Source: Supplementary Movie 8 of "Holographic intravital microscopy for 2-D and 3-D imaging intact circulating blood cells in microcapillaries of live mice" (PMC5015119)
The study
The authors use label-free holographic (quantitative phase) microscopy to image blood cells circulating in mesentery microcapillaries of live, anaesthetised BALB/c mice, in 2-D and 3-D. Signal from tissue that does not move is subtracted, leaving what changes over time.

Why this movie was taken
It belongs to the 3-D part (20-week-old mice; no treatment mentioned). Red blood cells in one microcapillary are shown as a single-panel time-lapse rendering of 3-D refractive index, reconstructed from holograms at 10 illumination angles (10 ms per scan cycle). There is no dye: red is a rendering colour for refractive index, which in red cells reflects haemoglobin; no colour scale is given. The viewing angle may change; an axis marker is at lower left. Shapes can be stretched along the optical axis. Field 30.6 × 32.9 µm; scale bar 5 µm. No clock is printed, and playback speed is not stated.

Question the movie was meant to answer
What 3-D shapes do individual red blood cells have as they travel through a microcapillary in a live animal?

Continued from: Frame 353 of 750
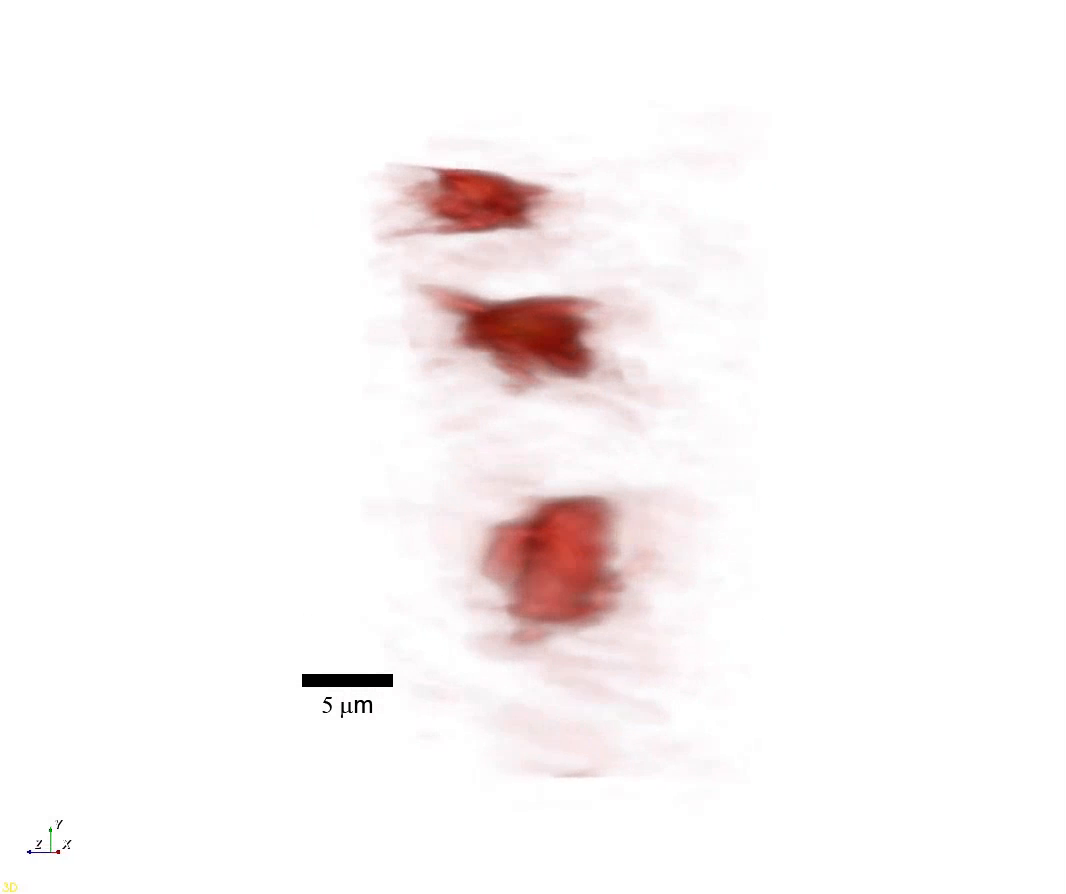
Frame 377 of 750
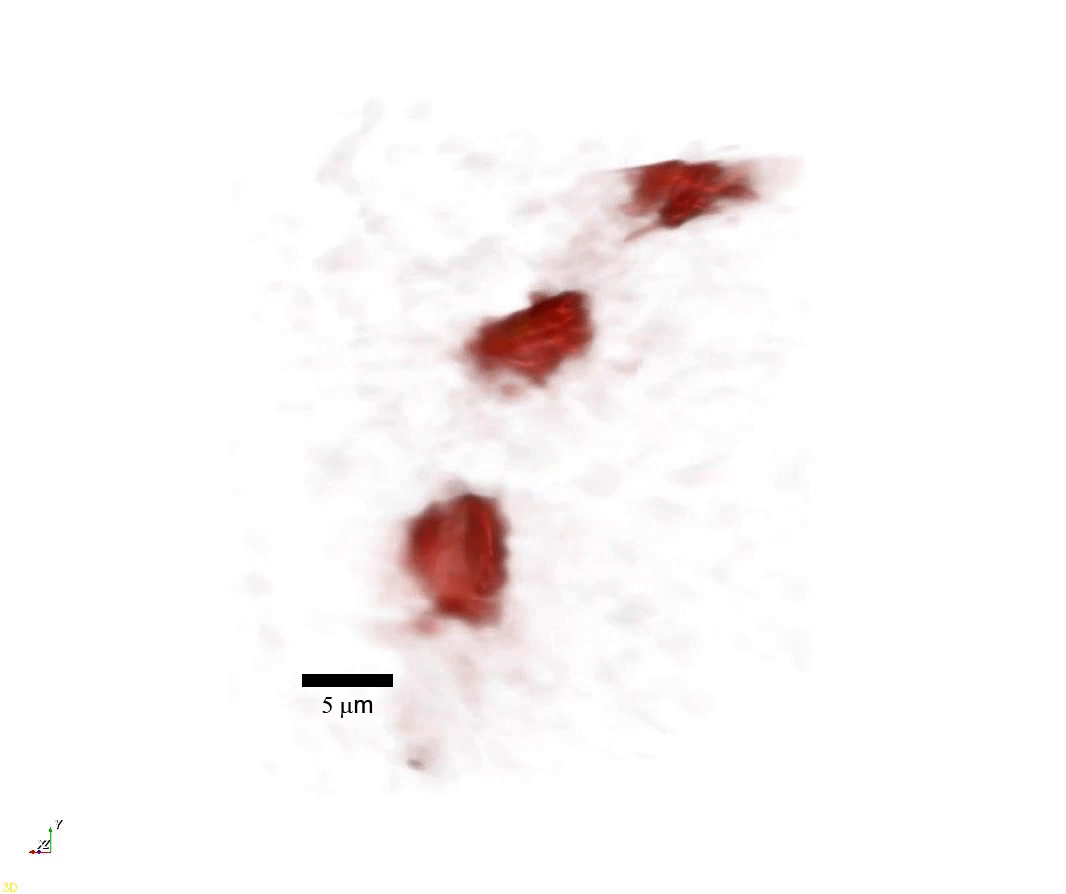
The red cells hold their places along the vessel, neither advancing nor clearly reshaping, while the same moment of flow is turned toward an oblique view, probably from behind. The bend reappears, and the gap between the leading and middle cells, foreshortened side-on, opens to about 12 µm, close to the 12–13 µm separating the middle and third. Red-cell spacing is therefore fairly even here, so the train is looser than a side view suggests.

The third cell narrows from about 7.5 to 5.5 µm and shows a lengthwise crease between two ridges, consistent with the membrane arching around its rear hollow. The middle cell's front spike shrinks to a knob of about 1 µm, so it lies mainly along the optical axis. That favours reconstruction stretch over my suggestion of local squeezing, although a thin membrane fin remains possible. The leading cell's flat front fits clipping at the volume's edge; the thin strand behind it could be a trailing limb or residual signal.

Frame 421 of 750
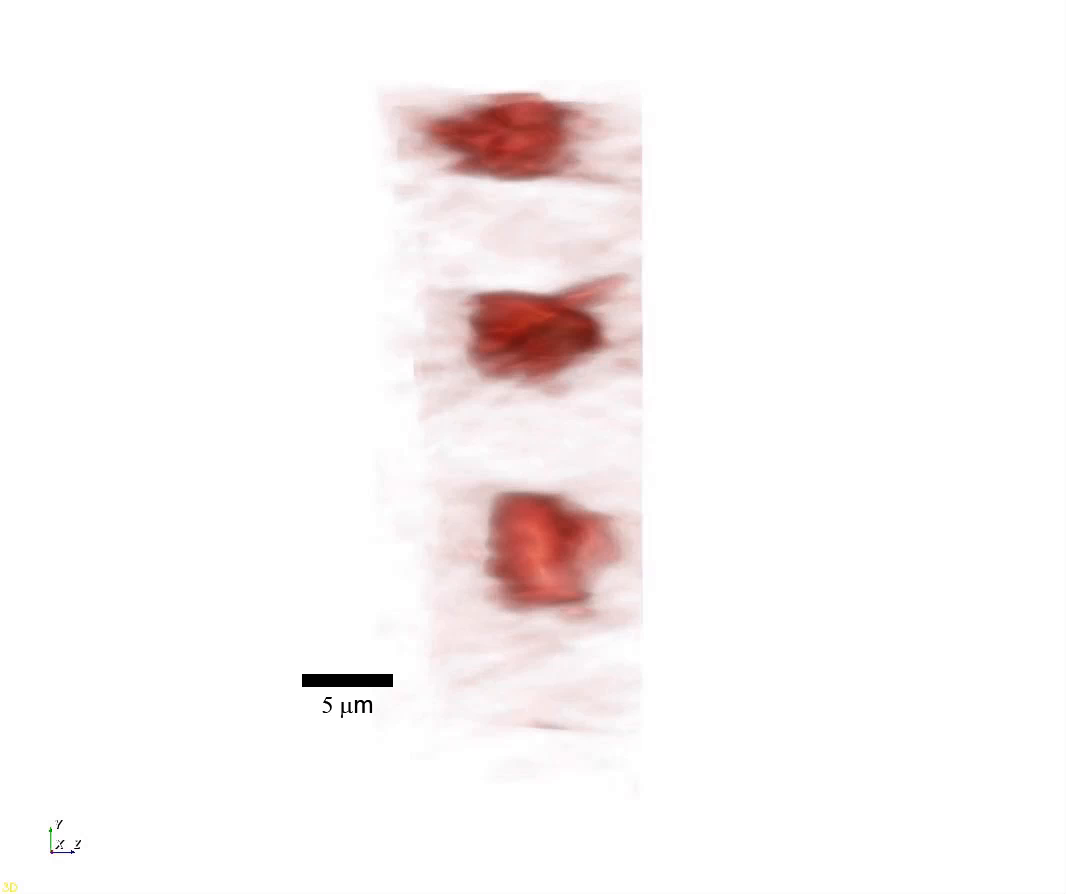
The red cells again hold their positions in the vessel while the same moment of flow is turned, nearly face-on from behind and then side-on, so their changing outlines are not deformation. Near face-on, the third cell's crease opens into a pale hollow almost ringed by haemoglobin-rich membrane folds. The cell is about 7 µm long, only 3.5–4 µm wide here, but about 7 µm deep from the side. Because the hollow shows through much of that depth, the cell may be a folded disc with a trough rather than a symmetric parachute, although limited illumination angles can erase front and back walls and stretch depth.

The middle cell's thick outer and thin inner rear limbs separate clearly, supporting a slipper or skewed parachute. Its front spike, hidden near face-on, reaches about 3 µm as the view turns; faint background streaks slant the same way, further favouring a reconstruction artefact over a membrane fin.

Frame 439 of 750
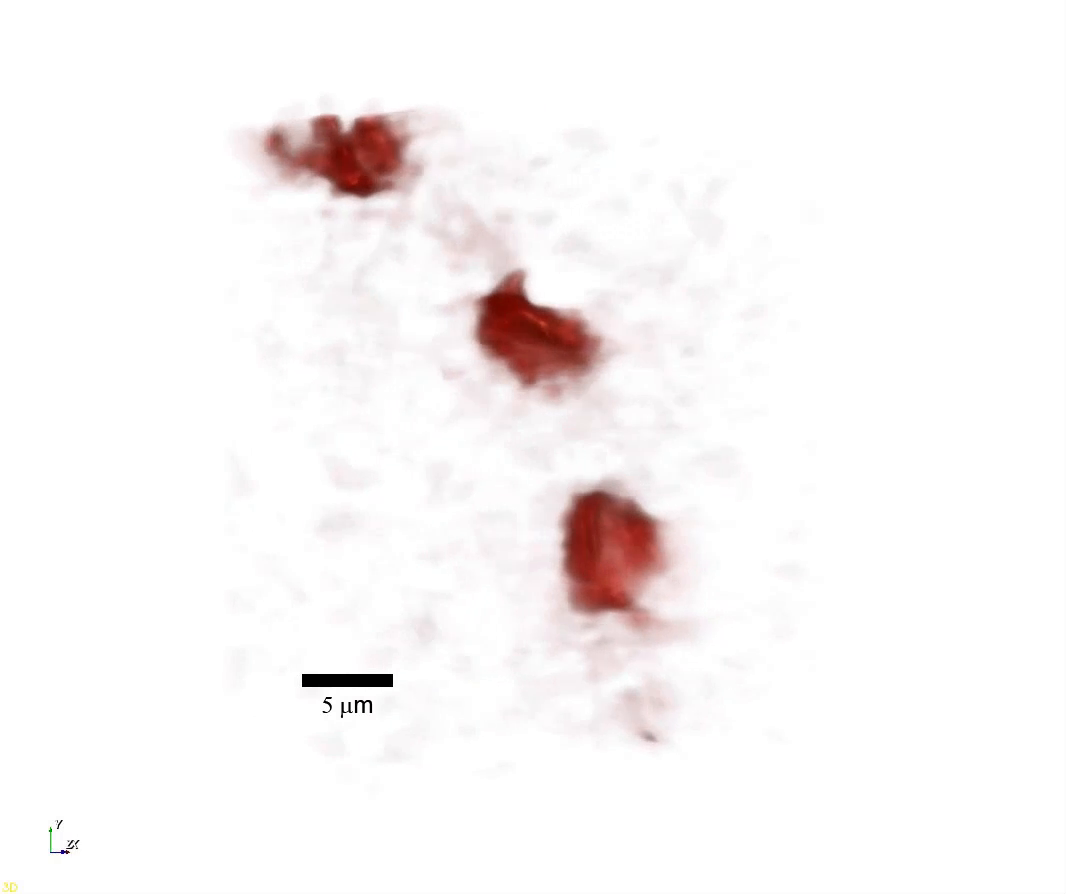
The red cells still neither advance nor reshape: each keeps its place along the vessel while the same moment of flow is turned from side-on toward face-on, and the bend reappears. The third cell narrows from about 7 to 5.5 µm at an unchanged length of nearly 7 µm, and its broad face resolves into a dense ridge beside a paler trough, supporting a folded disc.

The middle cell's front spike shortens from about 3 µm to a hooked stub of 1–1.5 µm. The background streaks shrink to speckle over the same turn, so most of the spike is probably depth stretch, though the stub could be a real membrane fold.

The leading cell, compact side-on, now shows lobes around a front notch and a pale pocket near its outer end. Its membrane may be folded around a hollow that the volume's edge cuts through, so the notch need not be a true front indentation. A faint patch with a dense tip upstream of the third cell could be another cell's front or residual signal.

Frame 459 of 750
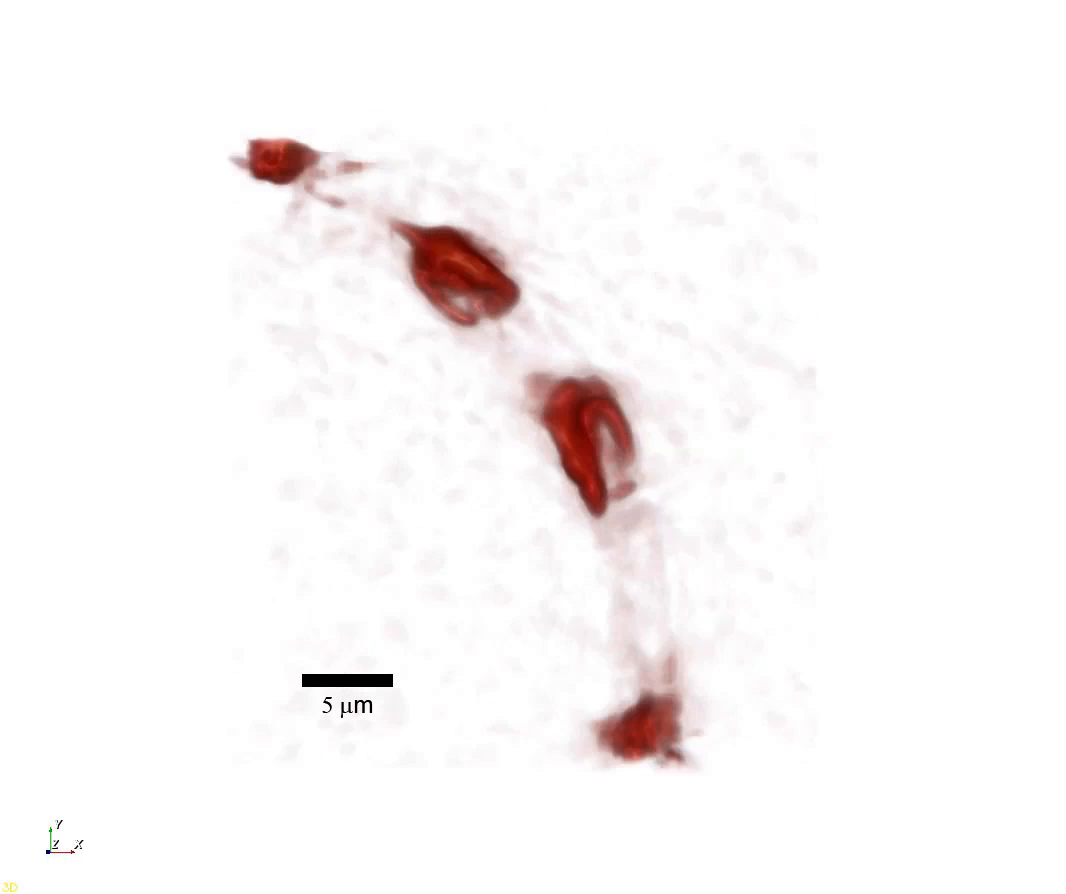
The view turns face-on and flow resumes, so the train advances again and a fourth red cell starts to enter. In about 20 ms the third cell moves about 7 µm, the middle one only 5–5.5 µm, and their spacing shrinks from roughly 13 to 11.5 µm. This again fits slowing toward the exit. The leading cell is leaving; two thin strands behind it may be trailing limbs or residual signal.

The cells also reshape as they move. The third cell's nearly closed arch opens, its thick inner limb extending beyond the thinner outer one, so a parachute-like or folded form now looks more like a slipper. Off-centre drag probably contributes, though rotation of the cell could do the same. The middle cell keeps its thick outer limb, while the thin inner one curves around a pale pocket.

One correction: the middle cell's front spike is about 2 µm long face-on and advances with the cell, so it is not mainly depth stretch. A drawn-out membrane fold remains possible, as does an artefact of the cell moving 2.5–3 µm during the scan.

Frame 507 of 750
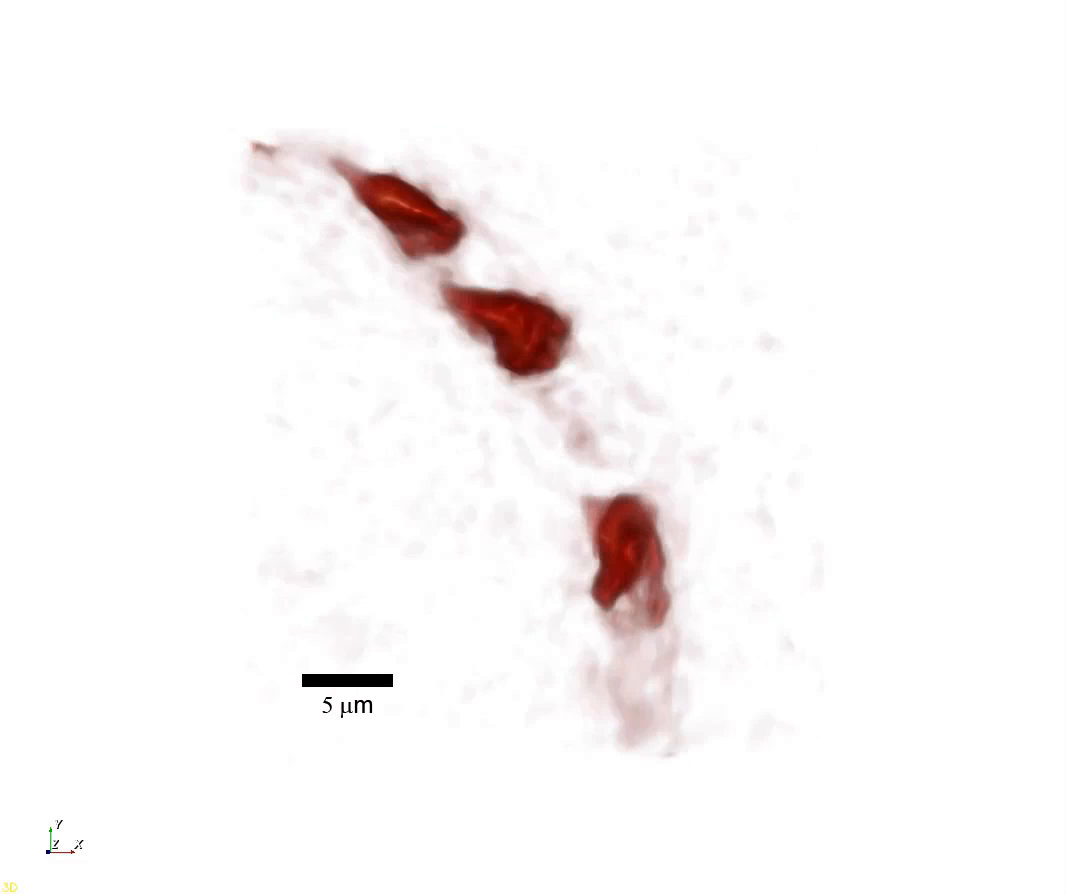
Red cells are now arriving as short convoys, and their speeds rise and fall together. The third closed on the middle cell from about 11 to 5 µm, touched it, and both left the volume. Meanwhile the middle, third and fourth cells, spread from exit to inlet, all slowed at one moment to about 60–150 µm/s. About 30 ms later the third, fourth and fifth were running at 230–390 µm/s. A change shared along the vessel points to the driving pressure, not only to local width; the heartbeat or a plug in a neighbouring branch could cause it. The three cells now present are the fourth and two newcomers. The fourth and fifth entered nearly touching, spread from about 7.5 to 10–11 µm between centres, and have narrowed only slightly since.

Before leaving, the third cell shortened and its slipper-like limbs became a near-ring around a pale hollow. Its membrane may have folded inward, or the cell may have turned.

The fourth cell gained a front spike only at the bend, and the fifth then became pointed at a similar place. This recurrence revives local squeezing as an explanation, though fast travel during a scan remains an alternative. The newest cell trails unequal limbs, more slipper-like.

A body about 1 µm long first touched the fifth cell's rear, then followed it separately at nearly the same speed: perhaps a platelet in the plasma gap, or a reconstruction fragment.

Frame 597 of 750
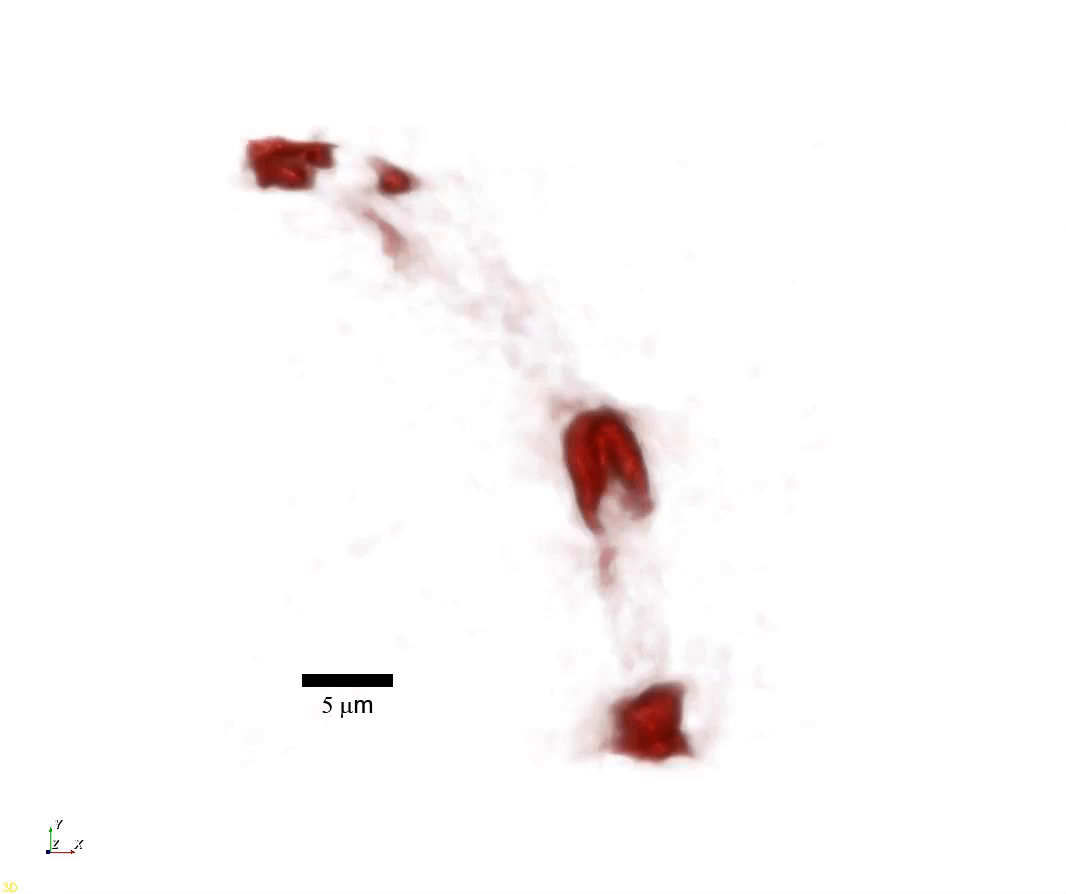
The capillary switches from convoys to more isolated red cells: the three cells present earlier leave in file, and the next two arrivals each come about 27–30 µm along the vessel behind the cell ahead. A third newcomer then starts to enter only about 15 µm back. The first newcomer enters at about 200 µm/s, reaches nearly 400 through the bend and falls to about 100 just past it. The three cells before it, however, crossed that stretch at about 230–270 µm/s, so not every cell is held up there.

The first newcomer rounds the bend without a sharp front spike, only a broad faint fringe, so neither squeezing nor an artefact affects every cell there. Its small rear notch becomes a ragged cup. The more slipper-like cell before it drew out a thin tail, but a small separate body lay at or near the tip, so the limb may be shorter than it looked. The second newcomer is a clear arch about 7 µm long, its two limbs around a rear hollow, strongly parachute-like.

A body about 2 µm across crosses the plasma gap behind the first newcomer at about 250 µm/s, and draws closer mainly because the cell slows first. Its independent motion and lower refractive index than the red cells fit a platelet, without proving it. The inner-bend strip reappears in the same place after cells pass.

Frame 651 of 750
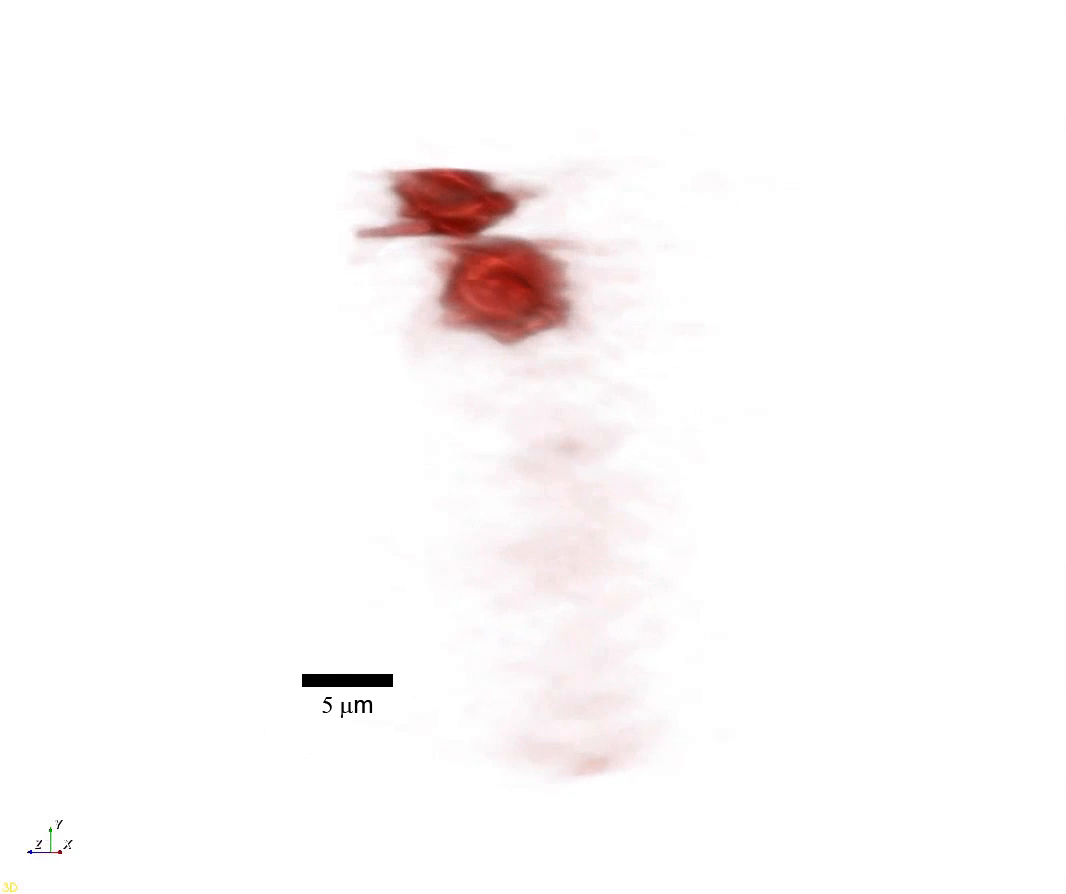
Two red cells cross the volume as a loose pair and draw together as the leading one slows at the exit to about 150–220 µm/s, with spacing falling from about 16 to 11 µm. No new cell enters, so a plasma stretch of at least 20 µm opens behind them.

Both cells reshape on the way. The leading cell's arch almost closes around a pale hollow in the bend, then reopens. This weakens my strongly parachute-like label: one cell passes from arch to near-ring and back, through membrane folding or rotation. Its inner limb then seems to lengthen into a hook, but the limb lies along the inner-wall strip, and its tip stays there as the cell moves on. The final long tail is therefore probably mostly wall-associated signal rather than membrane.

The small body follows just behind the leading cell until it is no longer distinct beside the limb, still consistent with a platelet carried in the plasma.

Flow is then held as the view turns. The follower spans about 7 µm mostly in depth, with curved ridges around its hollow, suggesting a bowl-like fold, though depth stretch contributes.

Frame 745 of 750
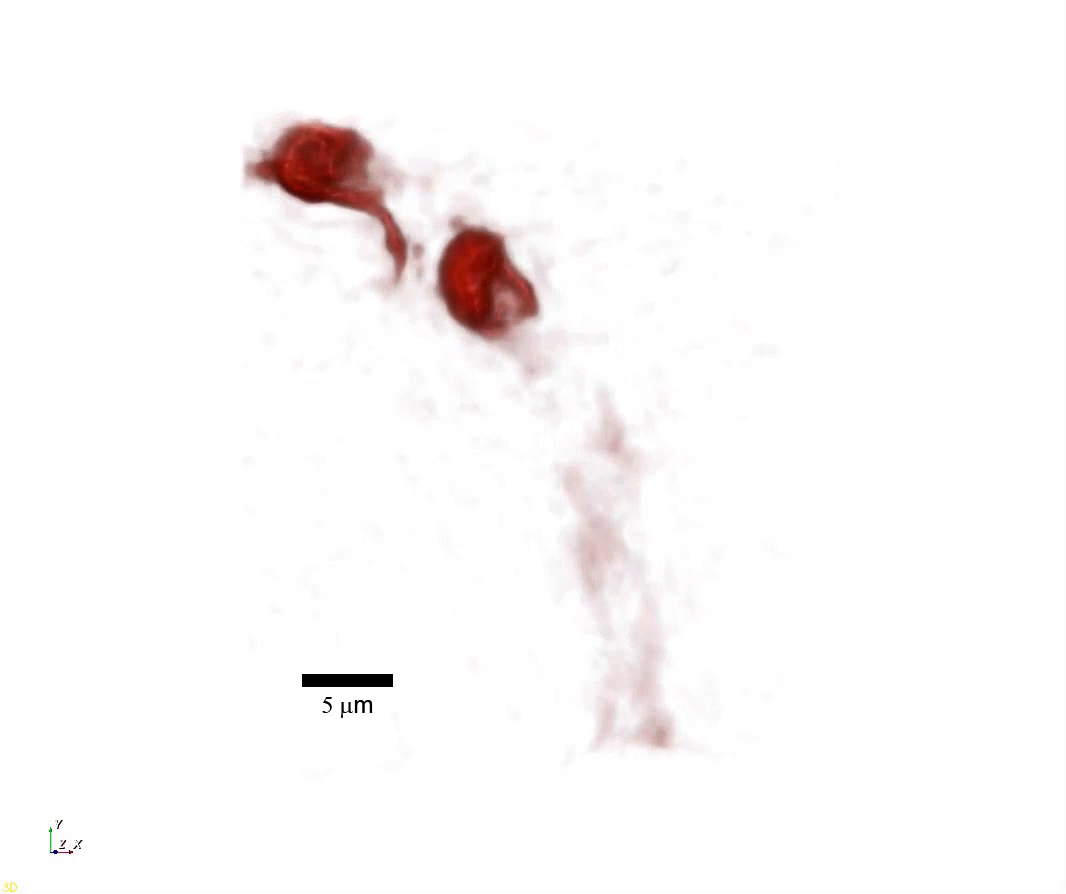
The red cells neither advance nor reshape: the same moment of flow is turned through most of a full sweep to nearly face-on, where the pair is still about 11 µm apart. The changing outlines are therefore different faces of two fixed cells.

The follower, about 6 µm by 5 µm here but roughly 7 µm deep from the side, folds a thick limb on the inner side of the bend and a thin outer limb around a pale rear hollow. This supports a lopsided bowl or skewed parachute, with depth stretch exaggerating its third dimension.

The leader has a compact body around a paler centre, with a curved tail 5–6 µm long on the inner side. The tail looks joined to the body in most views, but it lies where the inner-wall strip lay before this cell arrived, and its tip broadens and fades when seen obliquely. Most of it is therefore probably wall-associated signal touching the cell, with at most a short trailing limb at its root, so this is weak evidence for a slipper.

Behind them, only faint signal lines a plasma-filled stretch; no whole red cell is present there.

